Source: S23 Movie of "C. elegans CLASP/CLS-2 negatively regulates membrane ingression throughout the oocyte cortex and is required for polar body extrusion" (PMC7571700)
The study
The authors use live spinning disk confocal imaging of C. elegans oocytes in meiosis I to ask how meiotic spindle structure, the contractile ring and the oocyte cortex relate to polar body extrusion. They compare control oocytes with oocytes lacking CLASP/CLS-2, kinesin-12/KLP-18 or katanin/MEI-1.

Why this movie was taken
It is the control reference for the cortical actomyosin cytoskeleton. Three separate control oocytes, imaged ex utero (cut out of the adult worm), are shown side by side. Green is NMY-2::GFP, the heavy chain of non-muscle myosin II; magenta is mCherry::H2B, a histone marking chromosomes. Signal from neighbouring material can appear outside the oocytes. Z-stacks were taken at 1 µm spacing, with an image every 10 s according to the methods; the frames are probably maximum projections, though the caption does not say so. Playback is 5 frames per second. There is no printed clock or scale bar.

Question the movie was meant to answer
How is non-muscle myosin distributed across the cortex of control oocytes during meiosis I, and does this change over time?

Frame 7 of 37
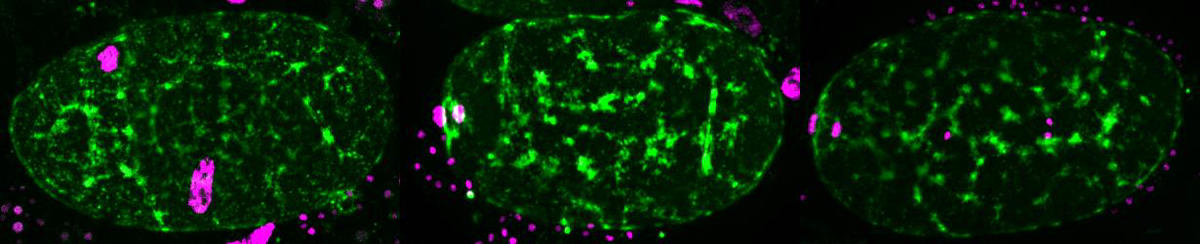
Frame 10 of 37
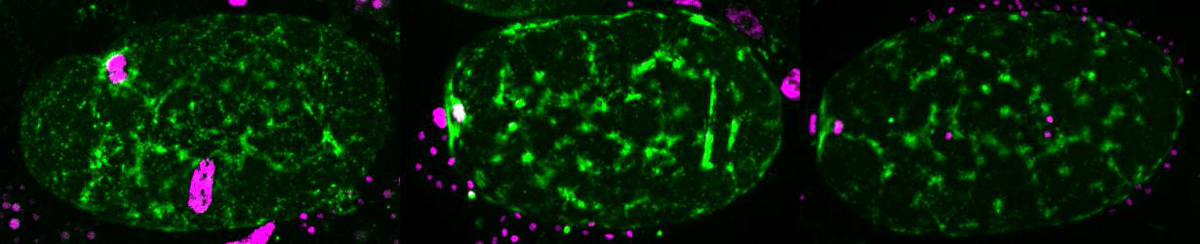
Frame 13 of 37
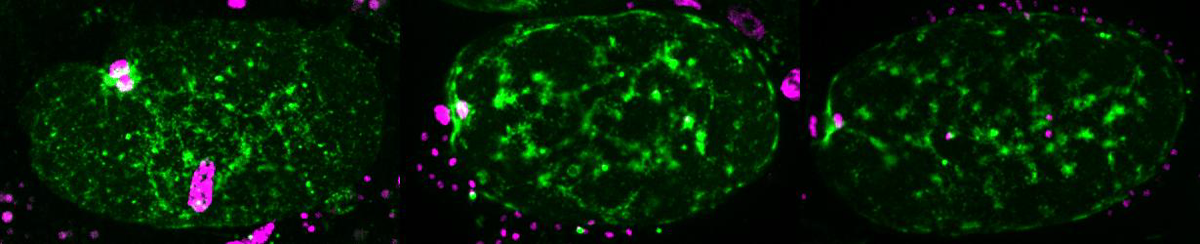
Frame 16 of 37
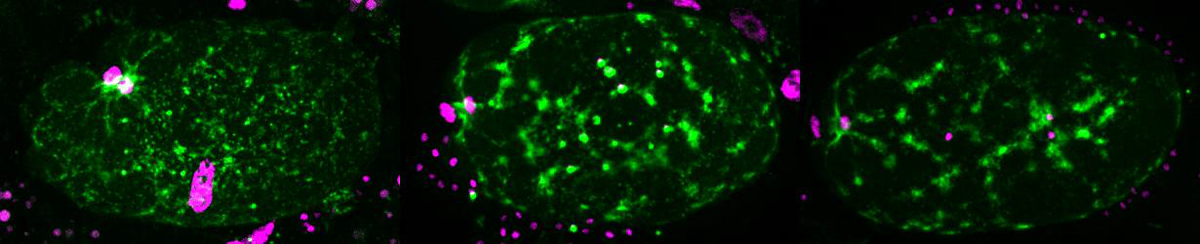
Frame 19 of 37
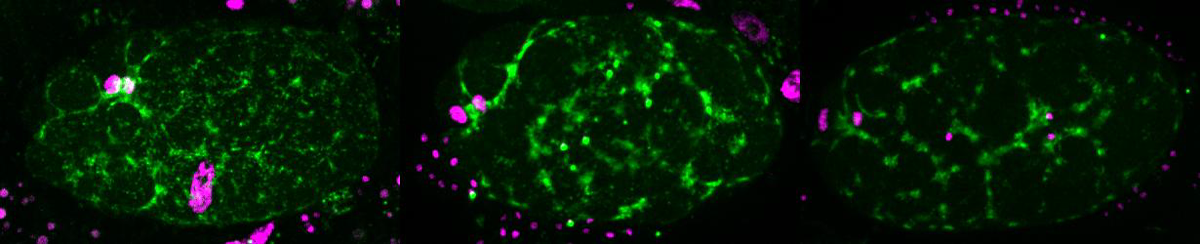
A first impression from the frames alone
A transient population of compact NMY-2 discs, some starting as miniature rings, appears only during the ingression phase. Seen: round, sharp-edged NMY-2 discs, sometimes in pairs, appear from about frame 10. Some look like tiny rings in the left close-up (frames 13-14). In the middle oocyte they are nearly all gone by frame 23. They look unlike the ragged, branched patches and turn over separately from them. Established: cortical granules undergo exocytosis around mid-anaphase I, and in other secretory cells actomyosin coats can compress fusing vesicles. Inference: the discs may be actomyosin closing on exocytosing granules, or alternatively the necks of small blebs. The background describes patches and a contractile ring, not this population.

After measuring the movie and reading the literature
Tiny myosin rings fill in on egg cortex
In one of three worm eggs filmed, three micrometre-sized rings of the motor protein myosin appeared at the surface during polar body formation and filled in to bright discs within ten seconds, which may be the egg closing its cortex over eggshell-building granules, though no granule marker was filmed.

When a C. elegans egg passes anaphase I it pinches off a polar body and releases cortical granules that build the eggshell. This movie was made for the first event. It may also show the second.

What the movie cannot tell us comes first. No granule or membrane marker was filmed with myosin, frames are 10 s apart, and exocytosis was not blocked. An unbiased search for dark cortex becoming a ring and then a filled spot found no excess over the reversed movie (211 against 206). Spot births peak in frames 12-15, but disappearances are as frequent (28 against 30). One of eight births before frame 10 also had a ring. Restriction to the ingression phase is therefore not established, and I claim only the events examined one by one.

Those events are striking. In the middle control oocyte three rings, about 1.3-2 um across, appeared in dark cortex and each was a filled disc in the next frame. One centre read 14, 17, 71, then 234, staying at or above 228 for five frames. The discs stayed in place and faded within about a minute. Two other chosen sites failed refitting. Only one of the three exceeds the 99th percentile of random positions by shape; the filling is the better evidence. The left and right oocytes gave no ring I would count.

It repeats in one of three further cortical movies. File s043 has eight refitted rings of 13 chosen, in two of three oocytes; six brighten at the centre in the next frame and two do not. Rings preceded 5 of 57 births there and followed 0 of 98 deaths. Its caption says cls-2 myosin, but its oocytes match the control anillin stills of S15, and s044 matches cls-2 myosin stills in S16 and S17. The files seem swapped. The repeat is thus anillin, with shorter-lived spots; the cls-2 myosin movie shows no clear ring.

The best reading is contractile cortex closing over fused granules, about 55%. Published granule release, mostly within 120 s of anaphase onset, fits the timing; myosin-driven coats that squeeze fused vesicles are known in other cells. Ordinary patches that look ring-like are the main rival, then bleb necks and endocytic cups.

The source paper describes only dynamic patches. Small rings are visible but unremarked in S15, and the area plot S19 shows a smooth decline. The laboratory's 2023 paper does not mention them in passages read. Imaging myosin with CPG-2 cargo at 1 s, with and without separase, would decide.

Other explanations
Ordinary pulsed cortical patches that chance to look ring-like or round: about 22%. For: the null forward/reversed test, most discs have no ring stage, anillin patches are compact at all times. Against: several rings are closed, hollow, appear in dark cortex and fill; 8 of 8 anillin rings exceed the random 99th percentile, but were hand-picked.
Necks of small blebs or pits in the buckling cortex: about 13%. For: same phase as global furrowing. Against: small, interior, fill in rather than widen; no membrane marker to decide.
Endocytic or macropinocytic cups after exocytosis: about 8%; same size and time, not separable.
Image artefact: about 2%. Compression outlines exist round magenta spots in the green channel, but the counted rings arise de novo and fill.

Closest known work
Nearest opened: PMC10760073 (passages), granule exocytosis and separase in C. elegans anaphase I; same cell, time and scale, no myosin or anillin in the passages. PMC4359923 (passages): myosin II contracts actin coats on fused lamellar bodies in lung cells, and cites such coats on Xenopus granules (Yu and Bement 2007); same mechanism, other cells. PMC10569601 (passages): same laboratory, NMY-2 foci and linear arrays in these oocytes; no granule-sized rings in the passages. PMC13245919 (passages): granules and linear elements, no NMY-2 hit. Abstract only: PMC7348895 (review of actin and myosin in exocytosis), PMC9477739 (F-actin/N-WASP condensates in this cortex, round and short-lived, not rings). Left as new: micrometre myosin and anillin rings that fill in, in C. elegans meiosis I; their tie to granules is not established.

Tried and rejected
Disc template counts and two generic ring detectors (18, 25) did not separate discs from patches. Unbiased dark-ring-filled search: no forward excess in any of 4 movies. Ring before birth v after death: S23 f10-20 1/38 v 0/58, f1-9 1/8 v 0/33; s043 f21-30 5/57 v 0/98; s044 0/99 v 0/153 over all frames; s045 f21-30 2/18 v 1/74. Seven of 18 hand-picked sites failed refitting. The birth burst in f12-15 is matched by deaths (28 v 30). mCherry in discs not claimed. A check gave no output.

